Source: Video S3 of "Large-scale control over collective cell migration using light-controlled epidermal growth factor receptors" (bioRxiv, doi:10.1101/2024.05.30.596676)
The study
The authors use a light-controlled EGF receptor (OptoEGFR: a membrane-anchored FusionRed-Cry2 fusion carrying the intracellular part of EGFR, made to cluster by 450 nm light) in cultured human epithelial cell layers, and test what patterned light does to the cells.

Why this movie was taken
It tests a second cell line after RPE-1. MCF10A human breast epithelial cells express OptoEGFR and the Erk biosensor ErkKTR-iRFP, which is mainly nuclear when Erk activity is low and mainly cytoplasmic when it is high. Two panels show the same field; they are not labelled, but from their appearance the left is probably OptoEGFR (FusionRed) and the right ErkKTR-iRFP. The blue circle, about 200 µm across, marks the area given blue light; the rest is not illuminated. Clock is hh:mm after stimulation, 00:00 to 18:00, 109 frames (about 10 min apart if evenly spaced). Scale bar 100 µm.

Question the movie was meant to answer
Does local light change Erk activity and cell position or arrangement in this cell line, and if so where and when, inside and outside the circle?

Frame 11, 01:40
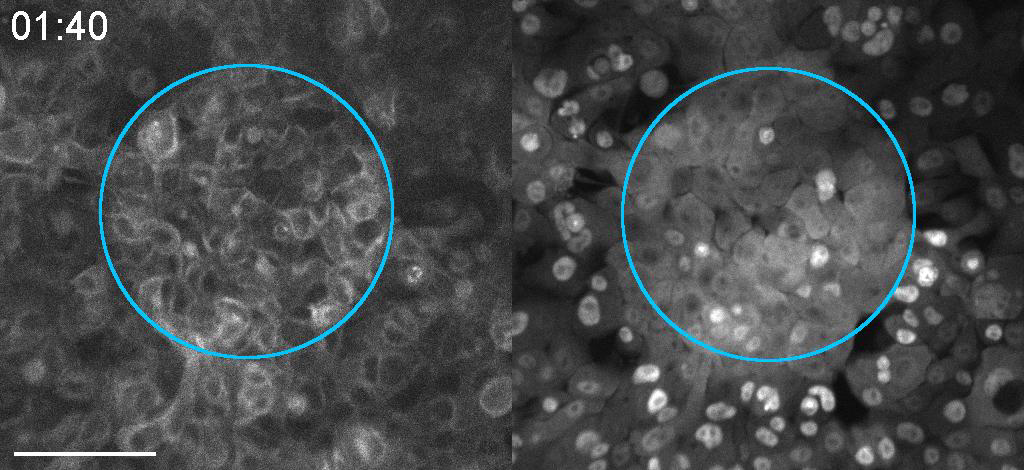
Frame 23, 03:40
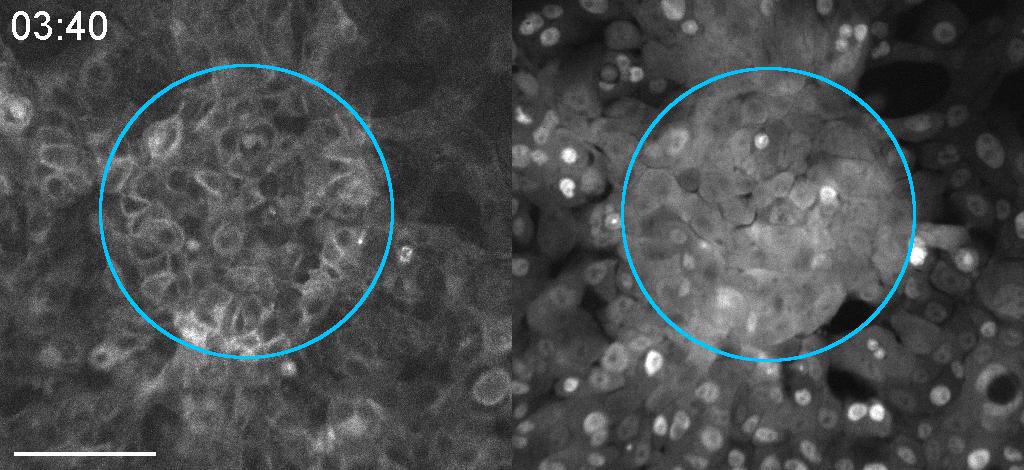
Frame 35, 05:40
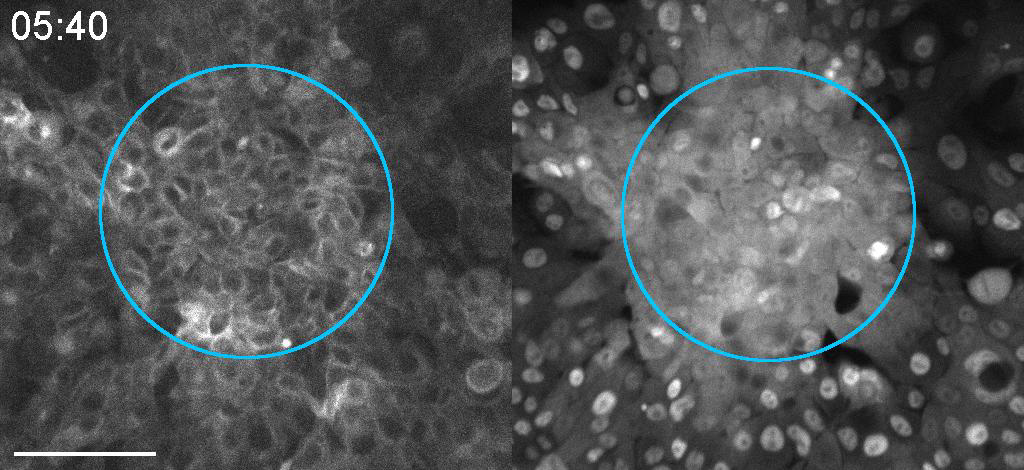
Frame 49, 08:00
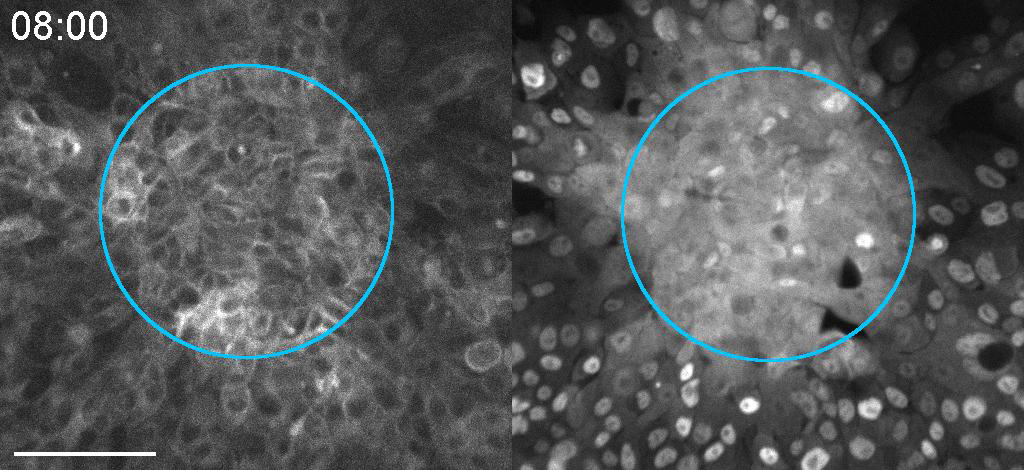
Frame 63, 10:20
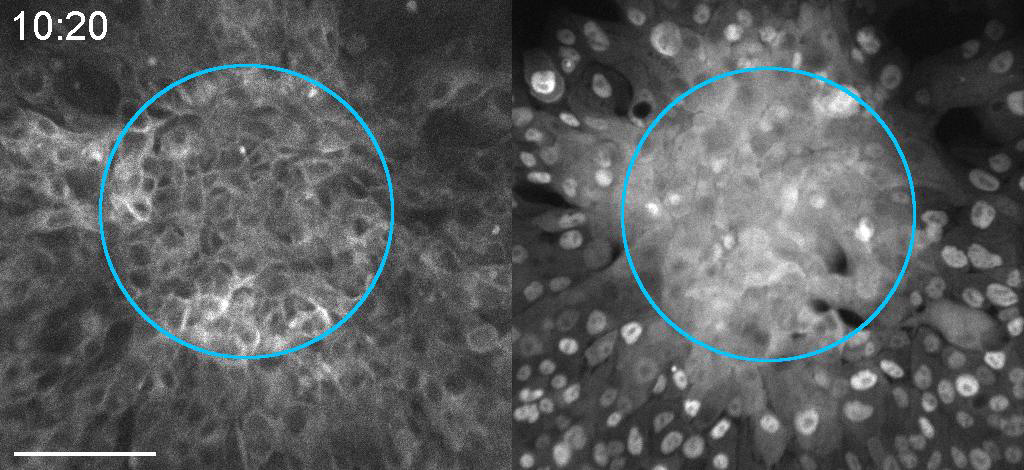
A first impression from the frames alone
Unlit, Erk-low cells far from the light join the inward flow from the first hour, ahead of any Erk halo. Seen: in my notes, cells across the field drift inward from the first hour, at about 8-9 µm/h for 6 h and then about 5 µm/h to the end, while most distant nuclei stay bright with ErkKTR. The flow therefore reaches much farther and much earlier than the Erk change. Established: ErkKTR responds within minutes, so a missed slow reporter response is unlikely. Inference: the moving cells do not need their own high Erk. They may be pulled through junctions by the lit island, or crawl toward a cue such as tension or an EGFR-independent signal. An organised long-range inflow toward a 200 µm patch runs opposite to the usual expectation that EGFR/Erk activation makes cells spread outward.

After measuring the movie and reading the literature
Unlit, Erk-low cells flow toward the light
In this movie of a human breast cell sheet, 62 of 63 tracked cells well outside a blue-lit disc moved toward it over the first two hours while their own Erk reporter read inactive; the source paper already reports and explains such movement, and the early start did not repeat in its second movie of this cell line.

What could not be tested comes first. The movie has no dark frames, its disc is already Erk-active at clock 00:00, and distant cells already move in the first interval. So it does not show when the flow began or that light started it. In the paper's other MCF10A OptoEGFR movie, with a smaller disc, the early far inflow is absent: 10 of 44 distant Erk-low nuclei moved inward in the first two hours, rising to 69 of 94 at 6-12 h, at only about 0.8 µm/h.

Within this one movie the observation is real. Velocimetry in both panels and nuclear tracking show the unlit sheet converging on the disc from all sides. At 140-180 µm from the centre, inward speed is about 6 µm/h in the first half hour, about 8 by 4-6 h and about 4 after 12 h; drift does not explain it. Of nuclei beyond 140 µm that stayed Erk-low, 62 of 63 moved inward over 0-2 h, 100 of 100 over 0-6 h and 107 of 108 over 6-12 h. Their reporter ratio was flat while the same measure saw lit nuclei lose nuclear reporter within 40 min.

The phrase 'ahead of any Erk halo' must be narrowed. Just outside the edge (112-125 µm) Erk changes within 30 min; only beyond about 140 µm does the flow clearly precede an Erk change.

The OptoSOS control shows no inflow (43 of 80, then 33 of 70 inward), and unstimulated MCF10A average near zero in the paper. RPE-1 in S1 shows inflow that reaches farther tissue later.

The best explanation is inferred and is the paper's own (Fig. 5A): boundary cells move in through PI3K, and unlit neighbours follow by contact forces or by filling gaps. The paper's inhibitor and gap experiments support this. I did not separate pulling from crawling, and PI3K in unlit cells was not reported.

The finding is in the source paper. Fig. S1C is this movie's last frame, with Erk-off distant nuclei around the lit disc. The text states local ErkKTR export with tissue convergence, long-range displacement, and that Erk is neither necessary nor sufficient. Figs 2 and S2 plot range, speed and early zone width for RPE-1. What remains mine is the per-cell pairing of low Erk with inward speed, from one field. Elsewhere, MDCK followers take part in Erk waves, and a lit constricting patch pulls neighbours about a micrometre.

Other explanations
1. Earlier exposure: light, or another Erk-raising exposure, preceded clock 00:00, so the 'first hour' timing is overstated. For: disc already Erk-active in frame 1; S8 and S1 start later. About 55% as a contributor; it removes the timing, not the inflow.

2. Flow already converging in this field before light, about 12%. For: full speed in interval 1 and no repeat in S8 at 0-2 h. Against: it stays centred on the circle for 18 h; unstimulated MCF10A mean is near 0 (Fig. S3B); OptoSOS none.

3. Drift, focus or display artefact, under 3%: drift-corrected values are the same and convergence is radial in both panels.

4. Diffusible EGFR ligand, about 7%. No distant Erk rise; TAPI-1 and gap experiment argue against a need, though MCF10A speed with TAPI-1 is lower.

5. Short Erk pulses between 10 min frames, under 5%: distant median flat, no nucleus of 63 below 1.2; some single tracks dip by up to about a third (5th percentile 0.66), which may be tracking noise.

6. Scattered light acting on distant cells below the Erk threshold, about 8%: fits early Erk loss to about 125 µm; PI3K in unlit cells is untested.

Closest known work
Nearest: the source preprint 10.1101/2024.05.30.596676 (opened): same inflow, range, Erk-independence and model. Left as new: only the per-cell pairing of low Erk with inward speed, in one movie.

PMC9474505 (passages read): OptoShroom3 in MDCK; a lit patch displaces neighbours inward. Differs: apical constriction, about 1 µm, peak at 2 min, reverses when light stops.

PMC8548211 (passages read): EGFR-dependent Erk waves pass from leader to follower MDCK cells. Differs: here distant followers stay Erk-low.

PMC6131553 (passages read): EGFR-dependent long-range migration in confluent keratinocytes without a wound. Differs: global serum or EGF.

PMC6110746 (abstract only): force-transduction length limits leader territory.

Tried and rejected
Dark-versus-bright nuclear blob fraction as a halo measure: about 0.5 everywhere, even in the lit circle; failed its positive control, replaced by bright-nucleus area.
Nuclear detection needs brightness, so the ratio describes moving Erk-low cells and cannot count Erk-high ones; requiring a ratio above 1.3 selects Erk-low tracks by design.
PIV on S8 is noisy and near zero; nuclear tracking was used.
S4 PIV was not attempted: about 16 µm per pixel.
First S1 circle search failed, redone.
The permutation null treats overlapping windows as independent and overstates significance. Neighbouring nuclei also move together, so 62 of 63 is one field, not 63 independent tests.

